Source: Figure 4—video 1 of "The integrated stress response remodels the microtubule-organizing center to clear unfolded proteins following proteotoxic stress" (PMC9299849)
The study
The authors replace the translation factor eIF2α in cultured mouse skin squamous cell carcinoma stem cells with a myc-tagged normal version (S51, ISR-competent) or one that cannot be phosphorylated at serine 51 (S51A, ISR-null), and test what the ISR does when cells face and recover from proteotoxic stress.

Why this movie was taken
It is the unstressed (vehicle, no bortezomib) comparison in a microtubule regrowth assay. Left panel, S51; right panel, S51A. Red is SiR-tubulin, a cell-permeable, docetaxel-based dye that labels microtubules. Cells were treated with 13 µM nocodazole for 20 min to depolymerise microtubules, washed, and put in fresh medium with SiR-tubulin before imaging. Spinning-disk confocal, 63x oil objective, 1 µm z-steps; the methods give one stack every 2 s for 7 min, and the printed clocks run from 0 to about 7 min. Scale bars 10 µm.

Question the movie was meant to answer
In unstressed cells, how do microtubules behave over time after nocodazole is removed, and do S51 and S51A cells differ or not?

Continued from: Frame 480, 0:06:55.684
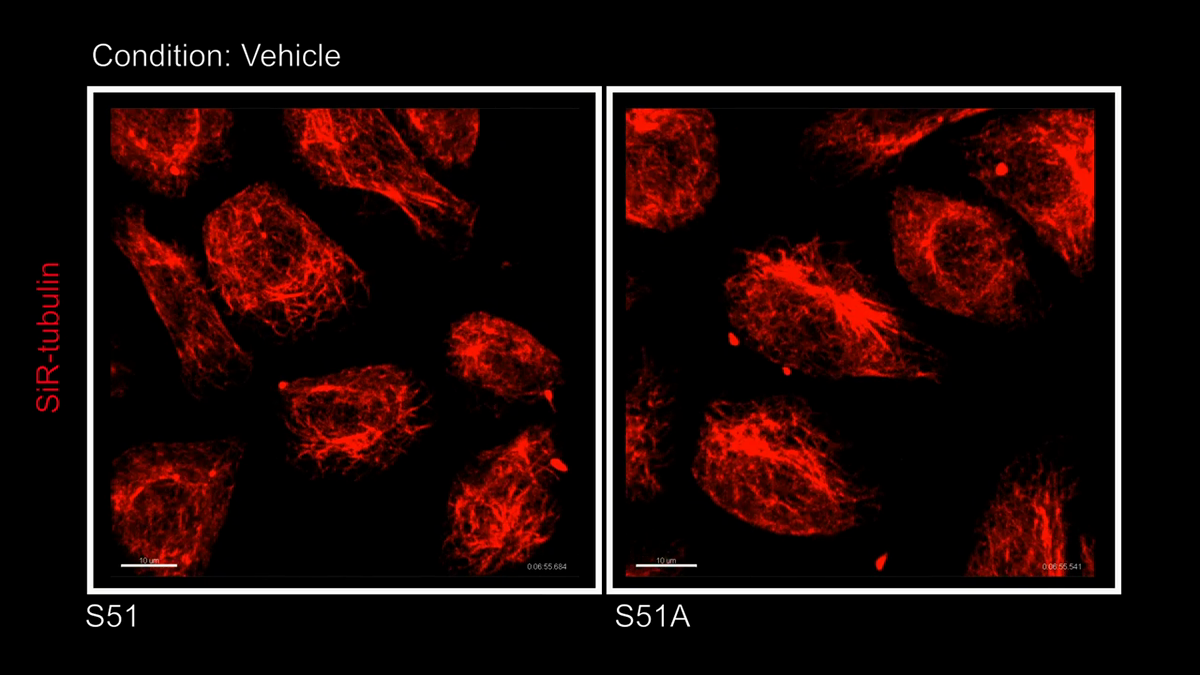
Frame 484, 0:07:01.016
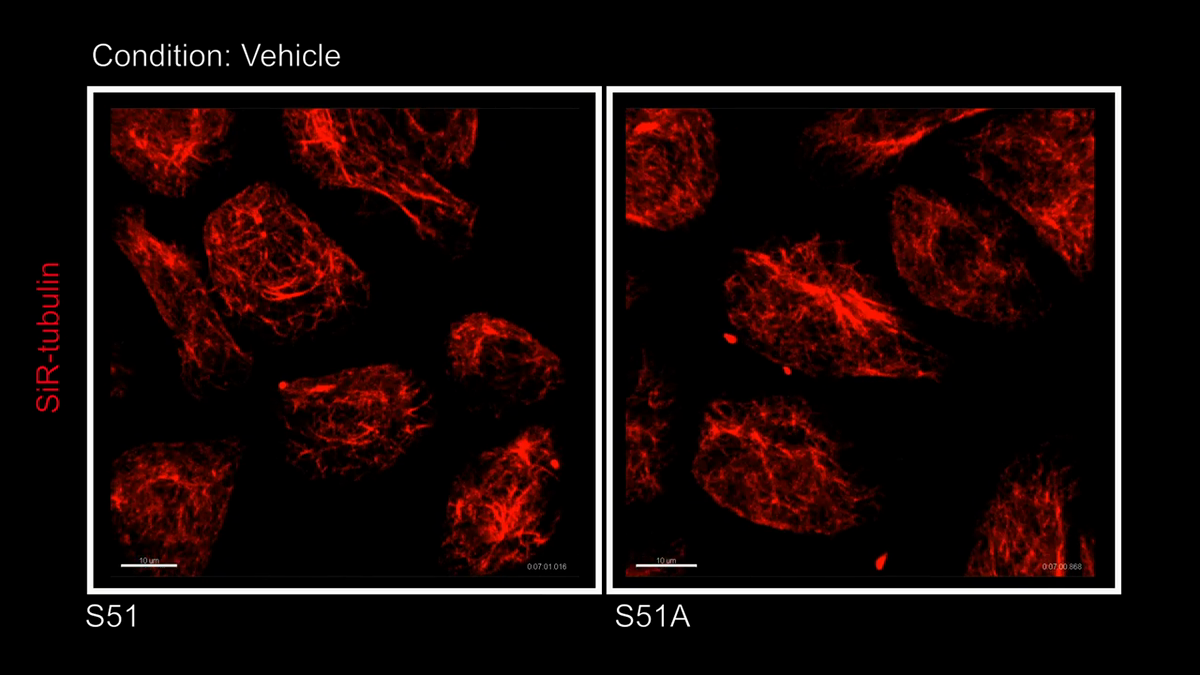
Neither genotype shows a biological change I can trust over these last 5 s: the cells keep their outlines and cell-wide arrays, but both panels abruptly reveal different filaments. Dense S51A centrosomal regions thin out, the perinuclear arc in a neighbouring S51A cell fades, and several bright round bodies vanish or shrink in both panels. Such synchronous loss is too fast and widespread for ordinary microtubule turnover; a focus shift or fewer z-planes in the final image is more likely than depolymerisation.

This view does expose more of the architecture. An S51 cell has long curved filaments sweeping around its nucleus, while the broad S51A aster resolves into bundles fanning from a continuous axis. That weakens my suggestion that its centrioles are separating, since the two clusters may have been overlapping bundles at different depths.

Both genotypes therefore end with extensive regrown networks, with no clear unstressed S51A defect, although the remaining brightness differences cannot establish relative rates.

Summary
These cells rebuild microtubules by seeding new polymer and then elongating it as nocodazole leaves. At 0:00 both genotypes hold only sparse fragments and compact, often paired, centriole-like dots; centrioles are known to resist such drugs (PMC12704290). In the first 50 s the dots brighten modestly in both genotypes. By about 1:46 polymer gathers around the dots, supporting their identity as centrosomes or centrioles, while scattered fragments also thicken. So probably both centrosomal and non-centrosomal sites contribute, although surviving remnants may elongate too. By about 2:40 the centrosomes carry true asters. From 3:30 to 4:26 their rays merge with the cytoplasmic mesh, outlining nuclei and reaching many margins. From about 5:20 most S51A cells slow toward a plateau while S51 cells keep adding polymer and nearly catch up by 6:55, as filaments spread and align with cell shape. Both genotypes finish with extensive, interphase-like networks. SiR-tubulin was loading throughout and can stabilise polymer, so its brightness doesn't measure growth directly. The abrupt change in the final frame is probably optical.

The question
After nocodazole removal, both S51 and S51A cells regrow microtubules within seven minutes, through the same sequence of seeding, asters and network filling. I see no regrowth defect in S51A cells, so without added stress eIF2α phosphorylation appears dispensable here. The frames at 0:00 (similar sparse starts), 1:46 (seeding in both), 4:26 (meshes in both) and 6:55 (cell-wide arrays, total signal within about 5%) show this. S51A asters are larger midway, with bright cores about twice the S51 area at 2:40. Single cells overlap in timing, however: S51 cells reach half their maximum signal at about 3:45–4:15 and most S51A cells at about 3:25–4:30, several of them earlier than any S51 cell. The answer is clear for overall regrowth and partial for rate: one field per genotype, saturated centres and possible unequal dye uptake leave a modest difference open, but any difference here favours S51A rather than showing a defect. This movie says nothing about stressed cells. In the companion movie after bortezomib, the two main S51A cells thicken cytoplasmic filaments for minutes around dots that form no obvious aster, unlike the unstressed S51A cells here.

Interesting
1. Some cells carry well-separated foci that each seed polymer: about 14–15 µm apart in two S51 cells, and about 7 µm in one S51 and one S51A cell. This could reflect G2 centrosome separation, the drug itself (nocodazole is reported to promote centrosome separation in other cells, PMC4441491) or extra centrosomes. I am confident about the separation, not its cause. Centrin and γ-tubulin staining, a cell-cycle marker and untreated controls would test it.

2. Foci within one cell grow unequal asters, as in the two-focus S51A cell by 2:40 (bright cores of about 11 and 4 µm²). They may differ in γ-tubulin recruitment or centriole age. I am moderately sure, since depth could contribute. Tagged γ-tubulin, an older-centriole marker and EB1 comet counts would test it.

3. Cytoplasmic polymer thickens away from visible asters from about 1:46. Golgi-based or other nucleation, or elongating remnants, could explain it. I am fairly sure of the gain, unsure of its origin. EB1 imaging with a Golgi marker, centrosome removal with centrinone, and complete cold depolymerisation would separate these.

